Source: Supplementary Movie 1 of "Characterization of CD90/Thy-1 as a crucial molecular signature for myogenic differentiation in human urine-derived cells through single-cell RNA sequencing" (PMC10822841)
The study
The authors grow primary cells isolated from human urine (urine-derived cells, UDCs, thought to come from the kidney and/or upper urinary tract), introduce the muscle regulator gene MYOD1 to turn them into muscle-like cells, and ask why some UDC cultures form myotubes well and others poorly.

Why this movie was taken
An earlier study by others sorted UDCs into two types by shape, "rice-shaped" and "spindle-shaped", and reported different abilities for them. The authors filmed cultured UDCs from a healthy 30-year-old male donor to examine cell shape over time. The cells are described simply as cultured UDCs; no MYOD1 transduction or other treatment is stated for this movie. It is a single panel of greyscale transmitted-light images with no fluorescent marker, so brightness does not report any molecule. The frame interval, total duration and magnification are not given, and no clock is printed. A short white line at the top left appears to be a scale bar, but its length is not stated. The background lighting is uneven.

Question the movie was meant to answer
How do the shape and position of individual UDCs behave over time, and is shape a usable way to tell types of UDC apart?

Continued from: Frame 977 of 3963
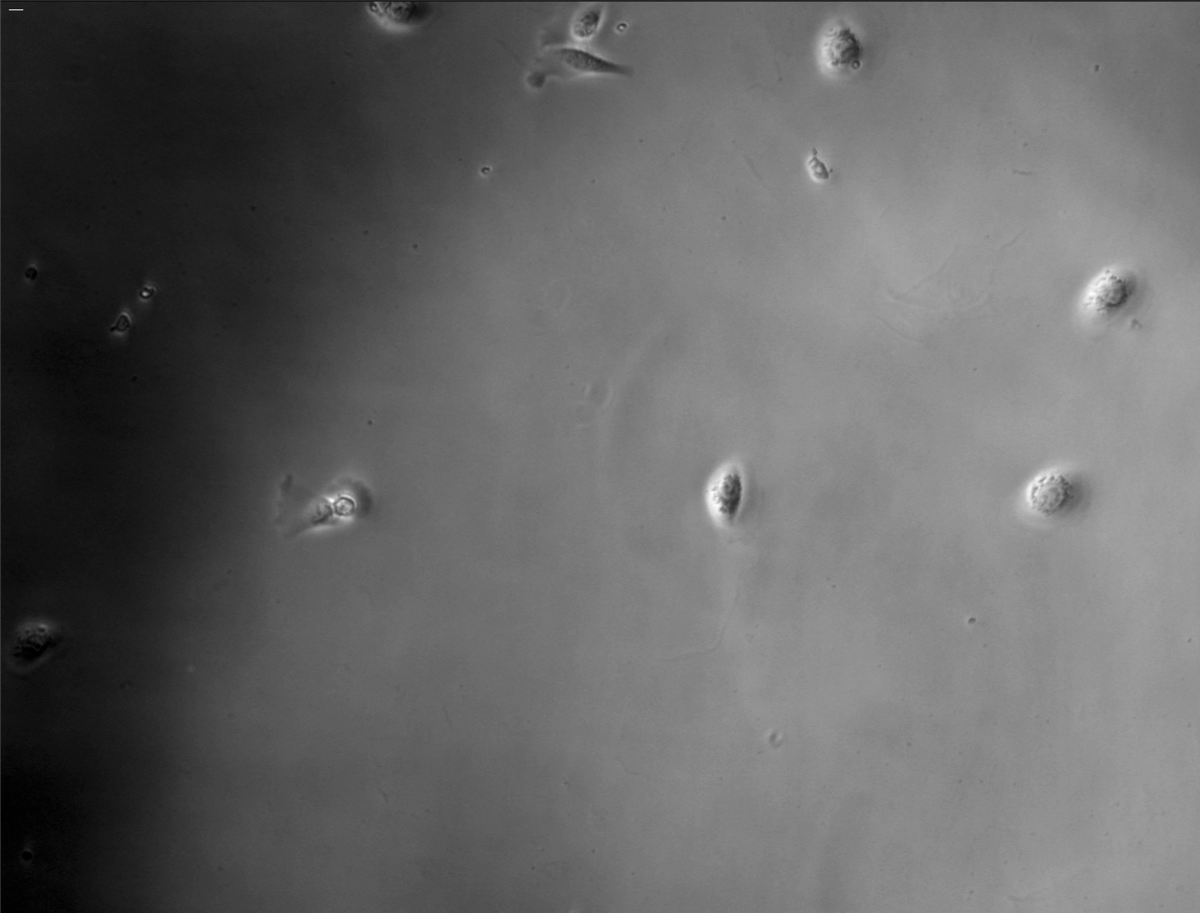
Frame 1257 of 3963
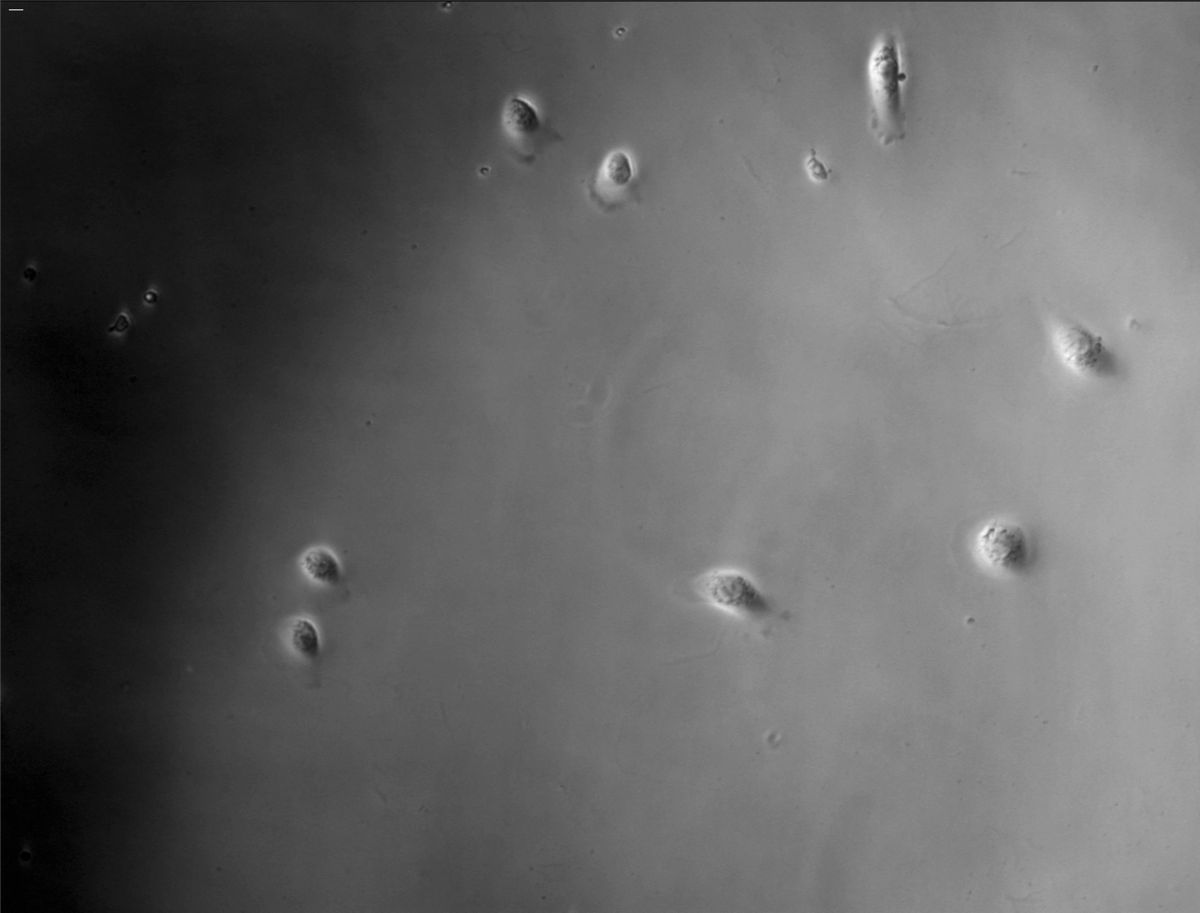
The former spindle's daughters come fully apart and become two separate migrating cells. Early in the interval they pull away from each other, each elongated behind its own lamella, as expected when sisters rebuild adhesions and polarise in opposite directions. Both then shorten into small, oval, "rice-like" bodies with ragged skirts and draw near again, tapering and rounding as they crawl on as close neighbours. So a cell that had been a spindle has produced two compact cells.

The sisters near the top edge behave alike: they separate and move inward, turning from elongated to compact with ragged lamellae.

The upper right-hand cell stretches gradually into a second long spindle, then blunts its lower end into a lamella. The right-edge cell rounds, spreads a skirt, then tapers to a point, while the cell below it stays round as it drifts. Shape therefore follows both migration and the cell cycle, though some cells change far less than others.

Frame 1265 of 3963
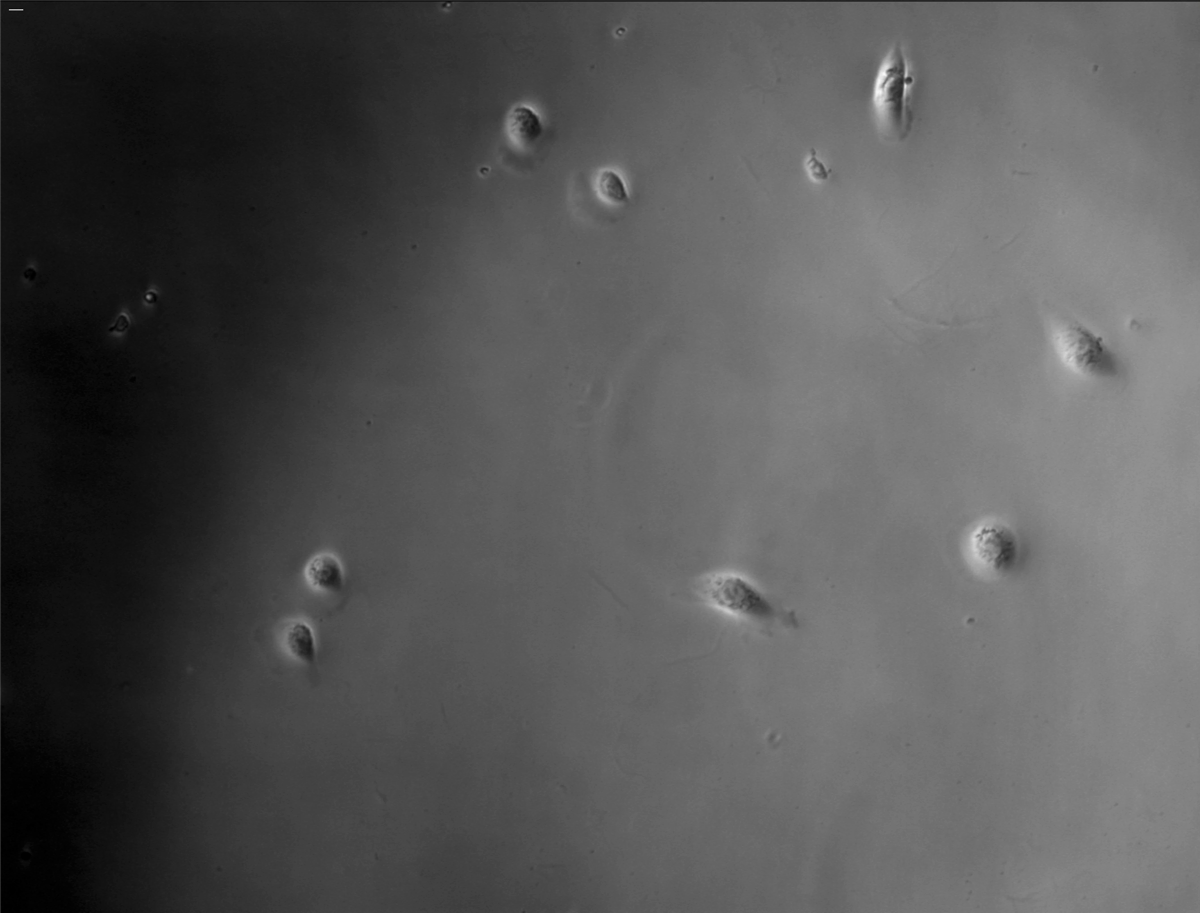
The cells are remodelling their protrusions faster than they travel. The long spindle at the upper right loses the ragged lamella it had just made at its lower end and shortens into a lens tapered at both ends. Its body hardly moves, so that front probably collapsed before firm adhesions formed.

In the nearby smaller pair, one cell withdraws its side process and rounds up. The other shifts its body down into its lamella, leaving a faint skirt on one side and a pointed opposite end, as expected when contraction follows protrusion. The daughters of the earlier spindle cell diverge slightly in form: one becomes rounder, the other a teardrop with a short tail, so presumed sisters need not match in shape.

The lower central cell lengthens as its process extends to a dark tip, probably a small adhesive front. The round cell to its right drifts slightly without spreading, and the right-edge cell barely changes.

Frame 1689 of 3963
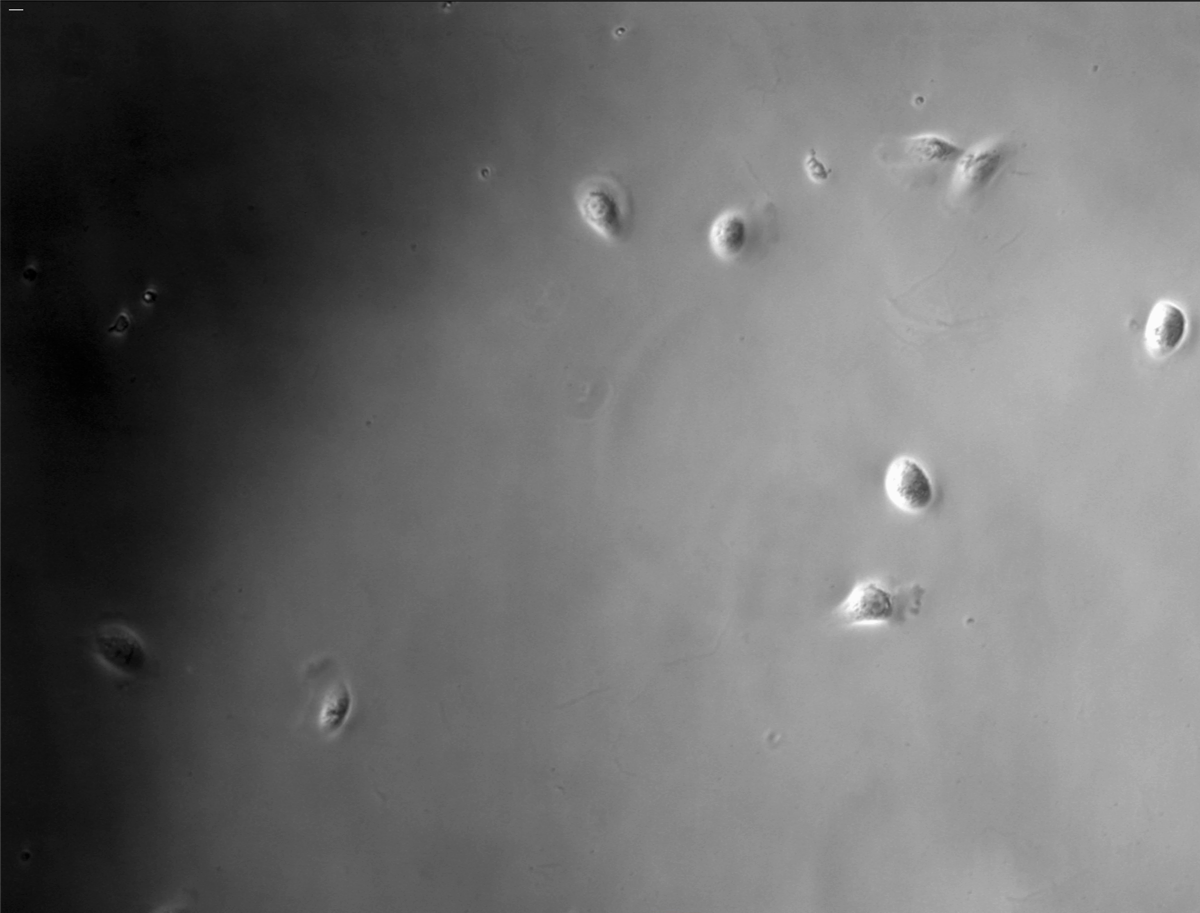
The former long spindle at the upper right divides. It shortens into an oval, tapers briefly, then pulls into a small, intensely haloed sphere, as expected when mitotic cells loosen adhesions and stiffen their actomyosin cortex. A narrow waist then parts it into two abutting bodies, which flatten into tapered, lamella-bearing cells, so a cell that had been a spindle has again given rise to two.

The lower central cell completes a shape cycle without dividing. Its oval body rounds above ragged lamellae, stretches into a long spindle that lasts through much of the interval, then shortens to a compact body with a ragged front, probably after one end released.

In the upper pair, a thin process temporarily bridges the gap between the cells before both become compact again. The earlier spindle's daughters crawl apart, each remodelling its outline. The persistently round cell mostly drifts without elongating; it and the right-edge cell end as bright ovals, from contraction or early mitosis, although focus may contribute.

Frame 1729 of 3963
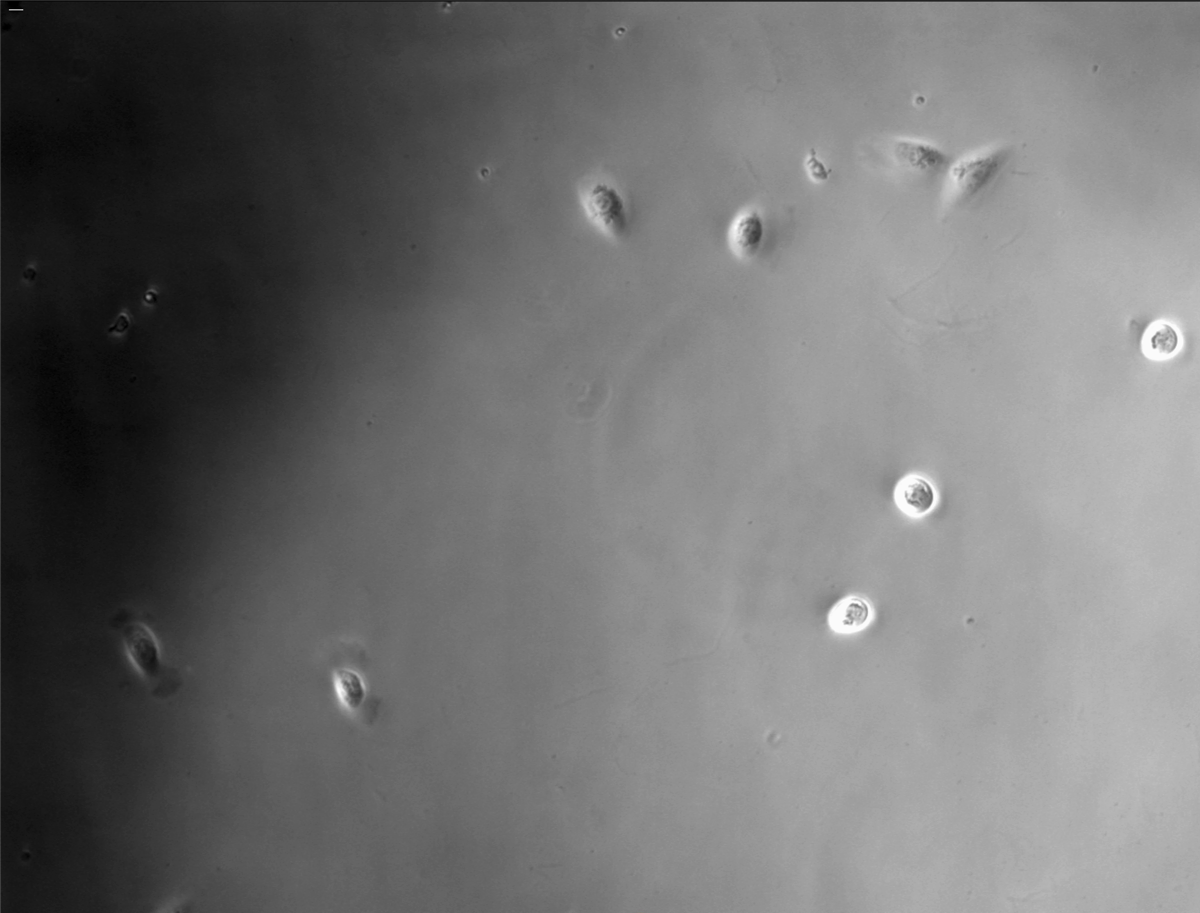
Three cells on the right half of the field are rounding up over the same interval, probably entering mitosis. The lower central cell changes most: it withdraws its ragged front, tapers briefly, then contracts through an oval into a compact, brightly haloed body. The persistently round cell and the right-edge cell tighten from ovals into small spheres. Focal adhesions are probably being dismantled while the actomyosin cortex stiffens. This strengthens early mitosis as the reading for the latter two, and focus alone is unlikely because nearby cells keep their spread outlines. No furrow or paired bodies are visible yet, so contraction or weakened attachment remains possible. The near-coincidence may reflect similar cell-cycle timing, or chance.

Meanwhile the newly divided pair flattens and tapers further, still nearly touching, consistent with respreading after mitosis. The leftmost cell lengthens with lamellae at both ends, and its neighbour also gains a second front. Compactness can therefore precede division as well as accompany crawling.

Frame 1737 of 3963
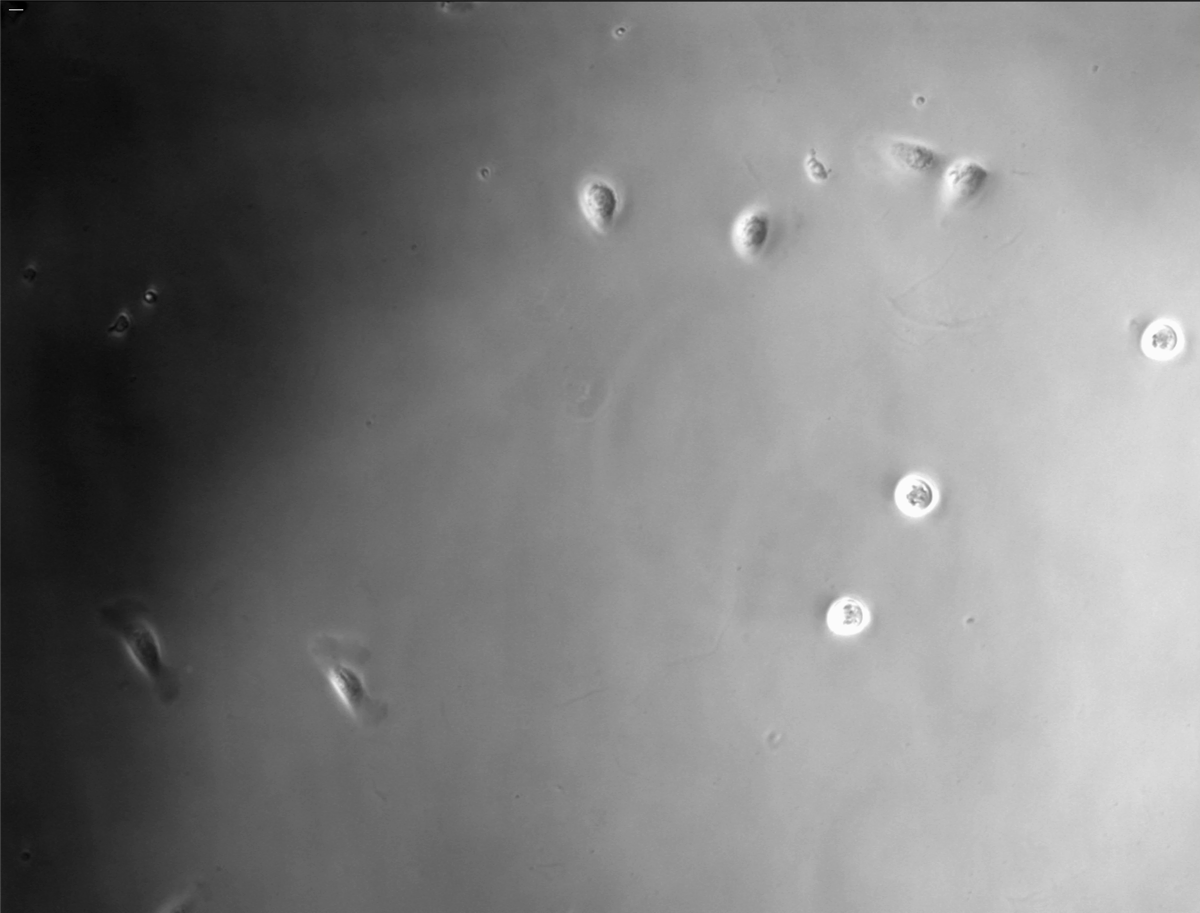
The lower central cell completes its rounding, going from a bright oval to a near-sphere, while the other two rounded cells hold their form and barely move. All three now look as mitotic cells usually do, with adhesions reduced and the cortex under even tension. In the persistently round cell, the dark contents draw into a smaller, irregular clump surrounded by clearer cytoplasm. This may be chromosome condensation or organelles regrouping, but the unlabelled image cannot tell these apart. None shows a furrow, so division remains unproven.

The attached cells keep switching form. One member of the newly divided pair shortens from a long taper to a compact oval, while its presumed sister stays elongated, so its respreading was not a one-way process. The uppermost cell to their left contracts into a teardrop. In the lower left, the opposite happens: the leftmost cell's neighbour stretches into a narrow lens beneath a widening lamella, and the leftmost cell also narrows. Elongation and compaction thus run side by side in the same dish, set by each cell's own state.

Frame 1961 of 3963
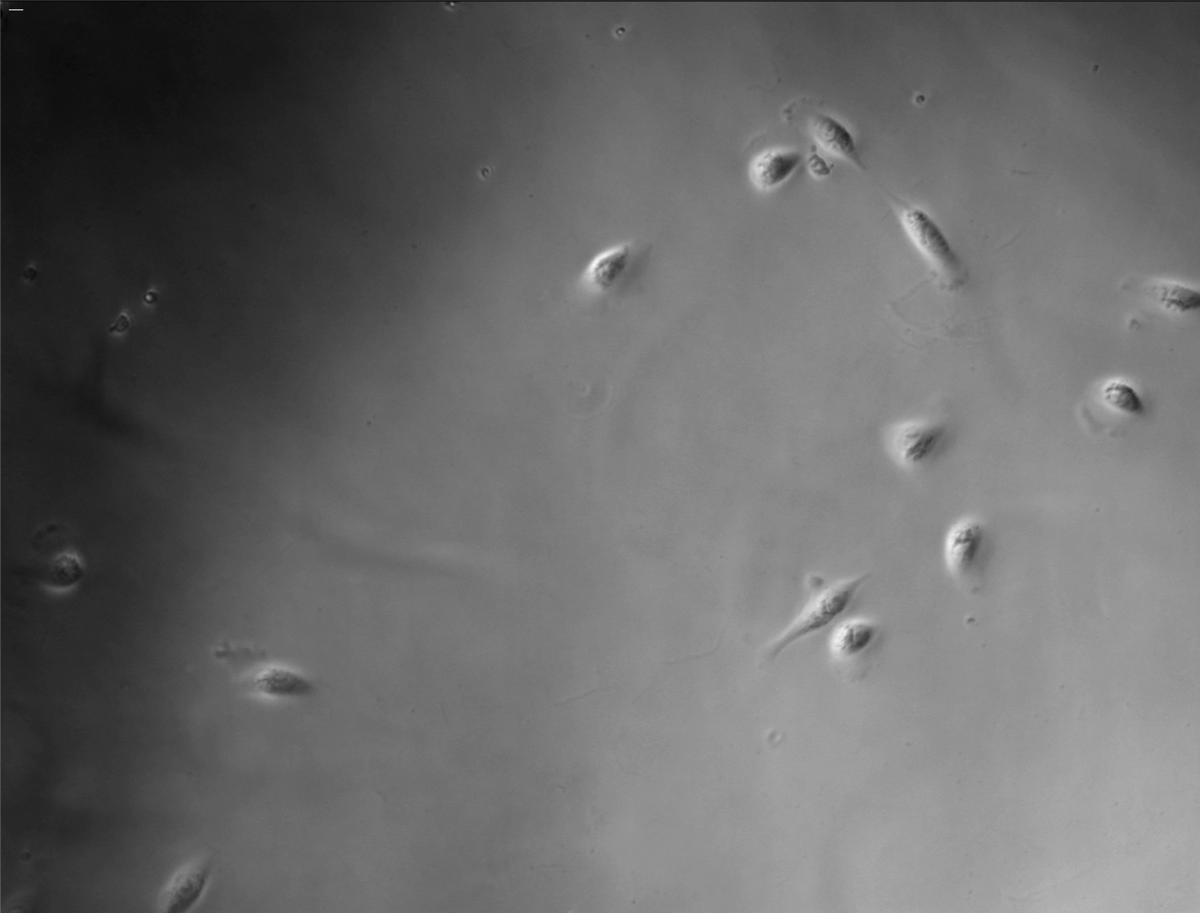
All three rounded cells divide, confirming mitosis. Early in the interval each becomes two haloed bodies joined at a narrow waist, as expected when an actomyosin ring pinches a cell in two, and all do so within a similar short window. The daughters then flatten and extend lamellae, probably by rebuilding adhesions. The persistently round cell gives two spread, tapered daughters, so its roundness was not a fixed type.

The lower central pair is the most telling: one daughter stretches into a long spindle while its sister stays bright and round beside it, later flattening to an oval. Sisters of one division would thus be sorted as "spindle" and "rice", probably because they respread at different rates and polarise differently.

The earlier-divided upper pair elongates end to end as its members pull apart, leaving a thin strand between them, perhaps a lingering adhesion, retraction fibre or residual bridge. The uppermost left-hand cell of that group narrows to a spindle and shortens again without dividing, while the leftmost cell becomes compact.

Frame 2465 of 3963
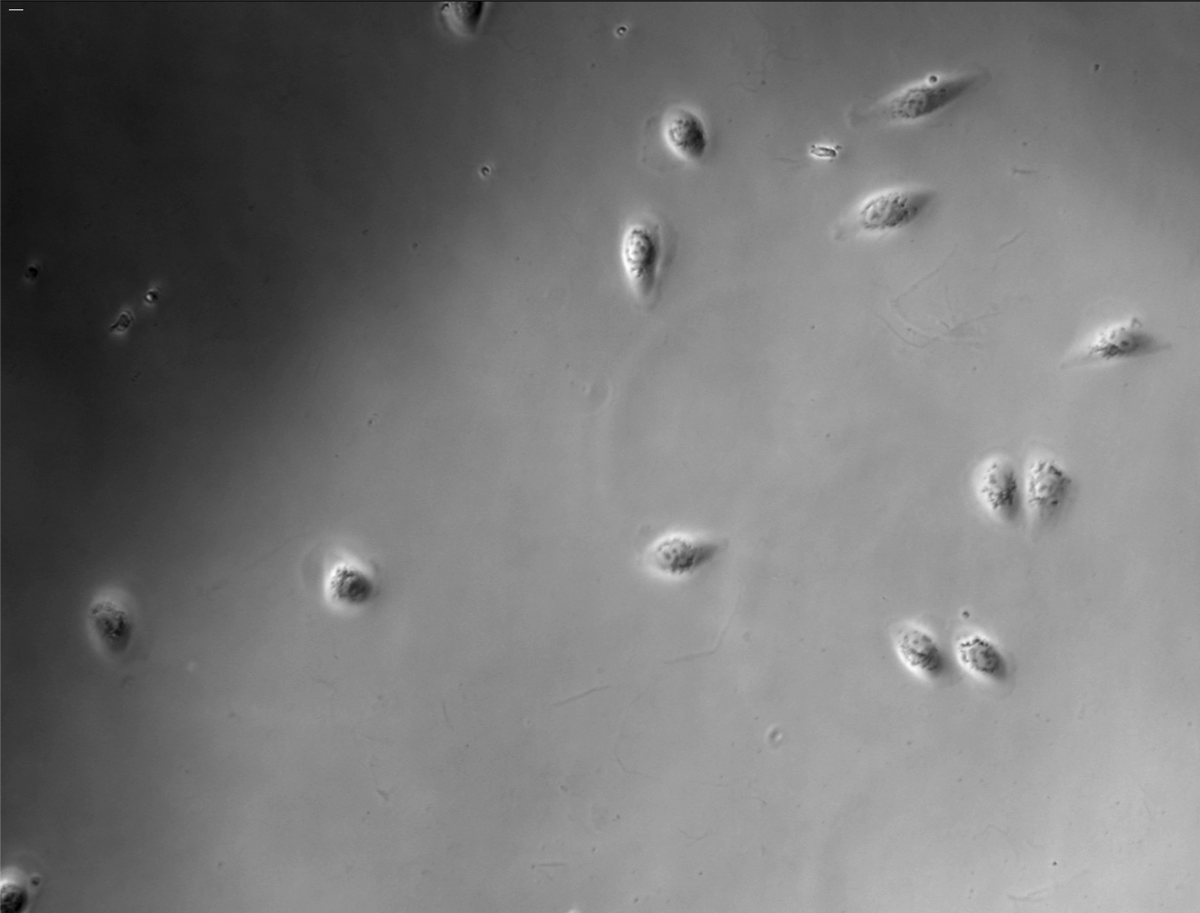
The cells stay in a migratory phase. No mitosis is evident, and the newest daughters trade shapes as they crawl. The lower central spindle daughter shortens to an oval early on, then travels away behind a ragged lamella, ending blunt with a short taper. Its round sister also becomes attached and tapers for a while. Their spindle-rice difference was therefore transient, probably reflecting respreading and polarity.

The two close right-hand pairs look like fresh divisions but form by approach: one joins daughters of the persistently round and right-edge cells, the other daughters of the persistently round and lower central cells. Proximity thus misleads about lineage as shape does.

The elongated member of the upper pair rounds early as its connecting strand disappears, then lengthens again. The cell to its left makes a lasting spindle before shortening. The lower-left cell's lamella repeatedly changes side, probably as competing actin fronts replace one another, before it rounds. At the left edge, two cells touch briefly, but only one remains in view there.

